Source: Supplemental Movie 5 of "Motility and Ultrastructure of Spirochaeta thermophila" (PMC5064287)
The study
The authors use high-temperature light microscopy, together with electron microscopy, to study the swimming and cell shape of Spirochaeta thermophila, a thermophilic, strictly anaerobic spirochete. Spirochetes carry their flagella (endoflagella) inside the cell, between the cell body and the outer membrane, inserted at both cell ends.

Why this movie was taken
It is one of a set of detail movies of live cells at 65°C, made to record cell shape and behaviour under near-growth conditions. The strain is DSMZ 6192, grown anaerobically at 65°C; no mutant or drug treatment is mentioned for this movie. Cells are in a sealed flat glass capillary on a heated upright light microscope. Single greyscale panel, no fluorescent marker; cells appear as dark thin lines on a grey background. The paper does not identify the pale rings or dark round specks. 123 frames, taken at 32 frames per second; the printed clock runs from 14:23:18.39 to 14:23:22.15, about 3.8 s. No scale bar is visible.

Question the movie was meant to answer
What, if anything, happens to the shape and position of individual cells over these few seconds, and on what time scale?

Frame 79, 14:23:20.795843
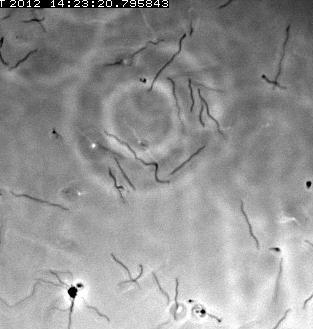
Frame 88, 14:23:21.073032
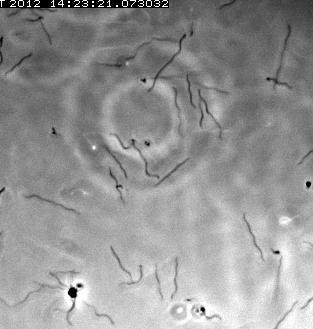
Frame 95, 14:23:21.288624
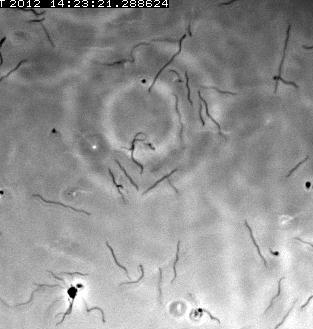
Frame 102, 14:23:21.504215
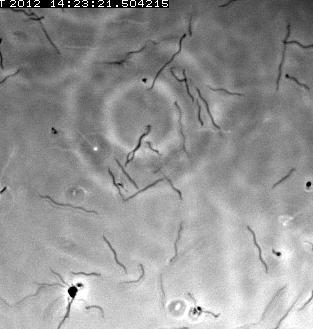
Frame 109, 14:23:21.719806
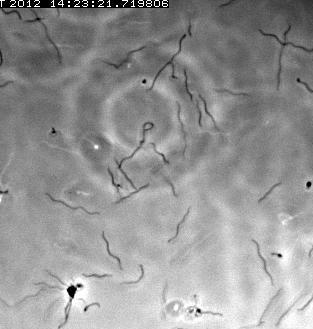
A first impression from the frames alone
A swimming spirochete buckles, winds its two halves into a hairpin, then unwinds and extends within about 1.4 s. Seen: a right-angled step and mid-body peak form (frames 77-88), the two halves close together (95-102), a compact rod carries an apex loop and split strands at the other end (102-109), and a continuous extended cell is back by 119-123. Established: opposing twist in an elastic filament can make it writhe into a plectoneme, and spirochetes flex when their end motors do not cooperate. Inference: endoflagellar torque drove the winding, and elastic recoil or one end's thrust undid it. The background does not mention this, and it suggests the cell cylinder tolerates a very tight bend without lasting damage. Single-cell identity is likely but not certain, because strand crossings are barely resolved and a short neighbour touches the fold.

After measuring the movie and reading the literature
Swimming spirochete folds into a hairpin, then reopens
In one filmed event, a long spirochete swimming in hot water buckled as its front end stalled and then went backwards while its rear end kept coming, folded into a doubled rod with a loop at the tip, and was back at full length about 1.3 seconds after the first bends.

The cause is untested: motors cannot be read or switched off here, and only one event is complete. What can be said is mostly descriptive.

The first reader's event is real, in one cell. A long, thin spirochete swims toward the upper left for about two seconds, both ends moving at similar average speed. A short neighbour crosses it early and parts cleanly by frame 40, so it is one cell.

At about frame 74 the front end stalls and right-angled bends appear. Over 0.4 s it gains 1.4 px while the rear gains 13 px; this is only a little more than earlier wandering between the ends. From frames 86-88 the front clearly goes backwards, by 40 px, while the rear advances 36 px, and they meet by frame 101. A small mid-body loop forms at frame 88 and grows into a doubled rod.

Counted twice, the doubled rod measures 91-95 px, matching 91-97 px before and 89-97 px after. In between, traced lengths fall to 75-90 px, where the cell is tilted, looped or hidden. The rod is darker than a single strand, about 2-2.5 times the earlier value but only 1.5-2 times the later one. The stronger evidence for one folded cell is direct: an eye, crossing strands and an apex loop with no free end.

Reopening is not a symmetric unwinding. One short arm draws up toward the loop at frames 107-114; by frame 117 the loop is gone and the cell lies extended on a new axis. Which end did this is unknown.

The favoured account is loss of cooperation between the ends. Against it, the clear reversal starts with the loop, not before it, and the ends converge faster than the cell swims, so winding or elastic closure may have pulled them in. A collision is possible too: the rear end touches another swimmer from about frame 82, though bends came first.

The paper reports the core: bends of at least 180 degrees, ends touching, near knots, with this movie cited and a time of 200 ms. It omits end timing, length and exit. Movie 4 re-shows the same event. One other hairpin in Movie 1 opens into a loop that persists for about 2 s.

Decoordinated ends, buckling, plectoneme and resolution are published for large gliding cyanobacterial filaments. A review says spirochetes are too stiff to buckle; this cell is an exception. Lasting harmlessness cannot be judged.

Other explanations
1. Two cells sliding past each other (about 5%). For: neighbours cross often, and one crosses at frames 19-38. Against: one continuous contour before and after, matching length, apex loop with no free end.
2. Collision or snagging as trigger (about 25%). For: the trailing end touches a straight swimmer at about 82-89, which is before the clear reversal and the loop; an end-on cell about 10 px from the first loop touches it around 91-92; the front may have met glass or an out-of-focus obstacle. Against: bends start at 74-78, before any visible contact.
3. Projection of a cell tilting in depth (below 5% as the whole story). For: traced length falls to 75-90 px. Against: resolved loop and paired strands.
4. Passive thermal folding (below 3%). Against: directed convergence faster than swimming.
5. Sticking of the arms rather than twist (about 25%, can overlap the main account). For: arms lie side by side and one later slides along the other; handedness unreadable. Against: crossings at 102-105.

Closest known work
PMC5064287 (source, opened): the same movie, the 180-degree bend and knot-like shapes. Left as new: end-by-end timing, the length check, the loop and the one-sided reopening, in 1 event.
PMC12286601 (opened at passages; nearest outside paper): gliding filamentous cyanobacteria buckle into plectonemes, one end moves faster and then reverses independently, and coordination returns as the plectoneme resolves. Same sequence. Differs: multicellular filaments mostly over 400 micrometres, gliding, far slower. Left as new: a similar sequence in a single swimming cell.
PMC7225975 (opened at passages): spirochete motility review; same-direction motors twist the cell and stop swimming; the body is 'not too flexible to be buckled by mechanical stress'. This one cell is an exception to that statement.
PMC11178357 (search listing only): self-buckling of gliding cyanobacteria.
PMC8609358, PMC7065911 (search listing only): endoflagellar structure; no hairpin in the opening shown.

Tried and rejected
Two-cell explanation: tested by length, darkness and earlier tracking, rejected. Drift and repeated frames: none. Automatic loop finder in Movie 1: failed its positive control, not used for counts; viewing its candidates led to one second loop. Close strands at (62,211) in Movie 1 not counted, may be two cells. Darkness as a strict two-strand test: withdrawn, because the single-strand value differs before (73-87) and after (99-107). Claim that reversal precedes the loop: withdrawn; they start together. Handedness, end identity after frame 100, and absolute units (no scale bar): not resolvable.

